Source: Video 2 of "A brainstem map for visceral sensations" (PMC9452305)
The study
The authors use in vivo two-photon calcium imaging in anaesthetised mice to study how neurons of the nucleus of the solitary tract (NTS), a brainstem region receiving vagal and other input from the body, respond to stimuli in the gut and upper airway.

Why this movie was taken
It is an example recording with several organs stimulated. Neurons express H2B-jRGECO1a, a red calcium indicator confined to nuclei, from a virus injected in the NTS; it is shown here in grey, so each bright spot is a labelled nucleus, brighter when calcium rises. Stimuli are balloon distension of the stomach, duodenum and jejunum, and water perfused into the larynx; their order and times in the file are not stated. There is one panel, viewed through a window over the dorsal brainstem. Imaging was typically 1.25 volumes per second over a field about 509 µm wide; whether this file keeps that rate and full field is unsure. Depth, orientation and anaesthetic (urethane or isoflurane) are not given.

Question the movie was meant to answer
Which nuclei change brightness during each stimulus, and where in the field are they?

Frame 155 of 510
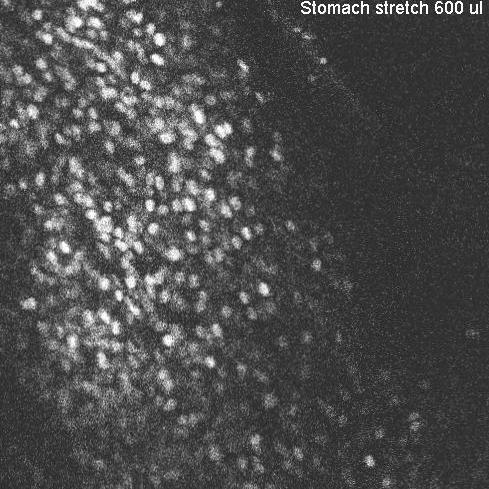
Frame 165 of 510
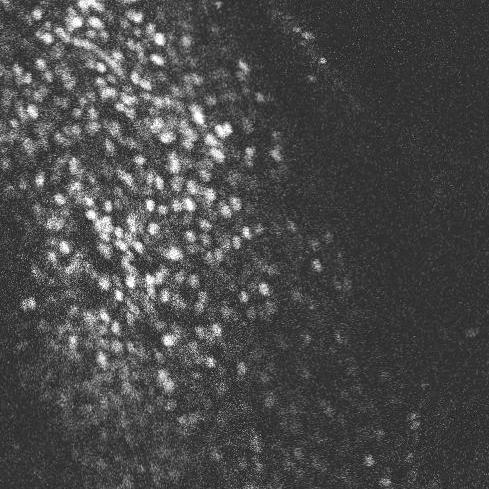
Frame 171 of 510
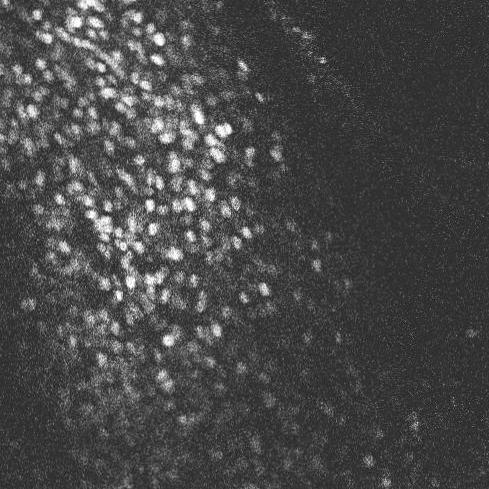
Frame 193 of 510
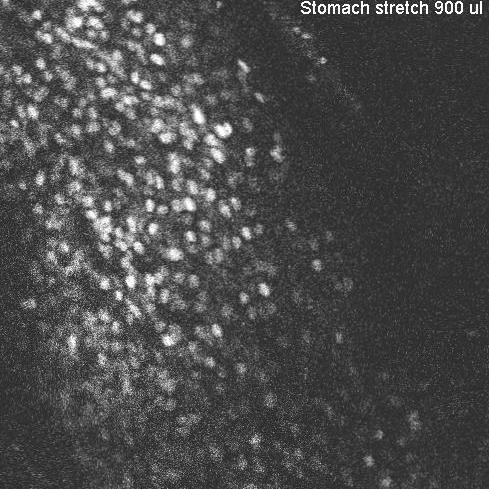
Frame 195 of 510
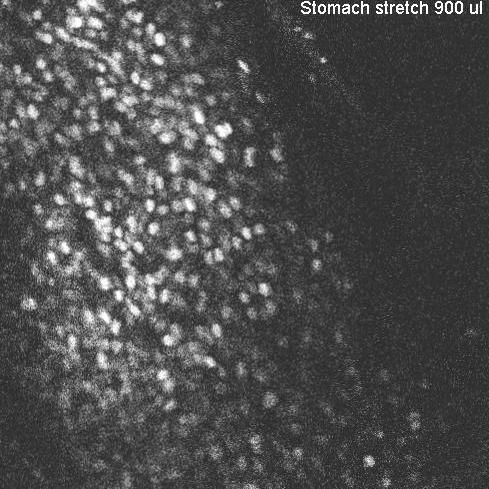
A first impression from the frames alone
A sparse-flank neuron stays raised long after stomach stretch ends, as if latched on. Seen: this nucleus is faint early, stands out around the 600 and 900 µl stomach stretches (155-171, 193-207), then stays visible at 218-276 while the stomach responders fade. It is still distinct at 339 and 407, and looks weaker by 421-436 and 509. Inference: one cell outlasting the population tail by many tens of frames suggests persistent firing, very slow calcium clearance, or ongoing input from another source such as residual gastric tone. A lasting post-distension signal in one cell type could carry a memory of gastric filling. The main alternative is slow focus drift bringing the nucleus into the plane.

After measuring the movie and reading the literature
One brainstem cell keeps rising after stomach stretch
In one anaesthetised mouse, 1 of 113 brainstem nuclei that brightened when the stomach was briefly stretched kept brightening for about 25 seconds after the largest stretch ended, and stayed clearly raised for one to two minutes, while the typical one had faded within about 15 seconds.

What is missing comes first: one cell, one 900 ul stretch, no spikes, no inert marker and no neighbouring plane. The cause is untested. The first reader's late claim also fails a control: by frames 401-429, 18 of 144 nuclei that respond to nothing are as raised as this one.

The earlier part holds. Labels mark 10-frame stimuli every 40 frames, and the authors state that 8 s equals 10 frames. The nucleus, visible from the start, ignores 150 ul, responds weakly to 300 ul and clearly to 600 and 900 ul (z -0.4, 2.7, 8.8, 7.9), with no significant step to other organs. All 30 of its largest steps surround those two stretches. After 600 ul it falls part of the way to a plateau. After 900 ul it climbs until frame 231, about 25 s beyond the label; none of 112 other responders rises in that time, and strong responders peak at 195-201. It is the only one of 113 with more than 70% of its peak left in the gap. At 217-229 it stands 102% above baseline, at 245-269 80% and at 330-360 55%; no non-responder of 144 matches these, though two match it at 282-309. So it is clearly raised for about a minute, probably two, and then cannot be told from drift.

Drift is real here: specks and many nuclei change slowly, and three other bright nuclei changed more in relative terms. It does not explain the early signal. The spot keeps its shape while doubling, its surround is almost flat, and none of 14 near non-responders exceeds +18% at 217-229. Regression on slow components decided nothing.

Further rise after the stretch favours continued input or firing over simple clearance, but a late onset also suits odd calcium handling in one cell, and I rate these nearly equal. Persistent gastric tone shared by all stomach cells is unlikely, because the median responder recovers. Only frames 201-229 are free of later stimuli. Memory of filling is speculation.

The paper sorts stomach responses into rapid and slow adapting, scored within the stimulus window. Its Fig. 1e plots a few rows that run on past 900 ul, without comment in what I read; its two-sensor comparison shows no general slow tail. The nearest paper opened, PMC10700140, reports minutes-long gut-driven activity in NTS GCG neurons of awake mice. What is new is one cell outlasting a brief gastric balloon stretch: genuine, ordinary in kind, modest in interest.

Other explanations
1. Focus or tissue drift. As the sole cause of the 201-269 signal 0.15; as most of what remains after about frame 400, 0.5. For: slow change in many non-responders (5-95%: -28% to +34% at 401-429); specks going 4 to 10 to 5 and 22 to 16, ~1 px centroid creep; anticorrelated slow traces; 3 other bright nuclei with larger relative slow change at 216-262, rank 4 of 275 (responders included); three non-responder components fit 77% of the trace, though reversed and shifted copies give 0.53-0.90, so that test decides nothing. The fast step at 190 is matched in relative size by 7 of 144 non-responders, mostly noisier traces since all are below z 4. Against: 0 of 14 near non-responders exceed +18% at 217-229 against +102%; 1 of 144 matches the step at 150.
2. Slow calcium clearance, nuclear buffering or a sick cell, about 0.35. For: late onset, slow decay (tau ~86 frames). Against: partial fast fall after 600 ul; 25 s of further rise.
3. Residual gastric tone as shared input, 0.15. Against: median responder at ~10% by 221 and 0 by 256. For: small shoulders at 215-235 in cells 51, 64, 117.
4. Spontaneous up-state, 0.08. Nucleus 20 switches levels spontaneously; but the target's large steps occur only at the two largest stretches.
5. Later organs prop up the signal, possible for the 330-370 hump; no significant step to any.
6. Splice or display artefact, <0.03. Dark level changes once, at frame 90, far from the event.

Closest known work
Nearest opened: PMC10700140 (passages). cNTS GCG neurons respond to gut stretch (mannitol, air) and, after eating, ramp and stay raised for a 30 min session; PRLH neurons stay raised after nutrient infusion ends. Same: slow, ramping, minutes-long NTS activity driven by the gut. Differs: awake mice, GCG data are population signals, contents not removed. What is left as new: a single cell still rising after an 8 s gastric balloon stretch ended, when the other counted responders had stopped.
PMC9452305 (source, opened): a few similar rows in Fig. 1e, unremarked.
PMC5727559 (opened in passages): rat DVC units with 10-30 s gastric balloon; passages read mention no long after-discharge.
PMC3907708 (opened in passages): asynchronous vagal glutamate release lasts hundreds of ms in mice, too short alone.
PMC4689513 (not opened, abstract only): minutes of firing after a brief stimulus in other neurons.
Searches found no closer report; older closed-access physiology was not reachable.

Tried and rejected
Persistence to 407: not kept, because 18 of 144 non-responders are as raised at 401-429. Regression on slow components: uninformative. Focus drift as sole cause of the 201-269 signal. Chance timing. ROI size. Sham onsets at 25, 35, 45 gave 1, 0, 0 false responders of 384. Shared gastric after-tone. A class of such cells: 1 of 113 at 900 ul; passers at 300 and 600 ul are nucleus 20 (spontaneous switching) and 106 (slow second rise). Cells 159 and 241, flagged in a check for large relative tails, were plotted: ordinary large responses that fall back, with low baselines. Raised nuclei after duodenum stretch (54, 4, 29) were not drift-tested and are not claimed as repeats.

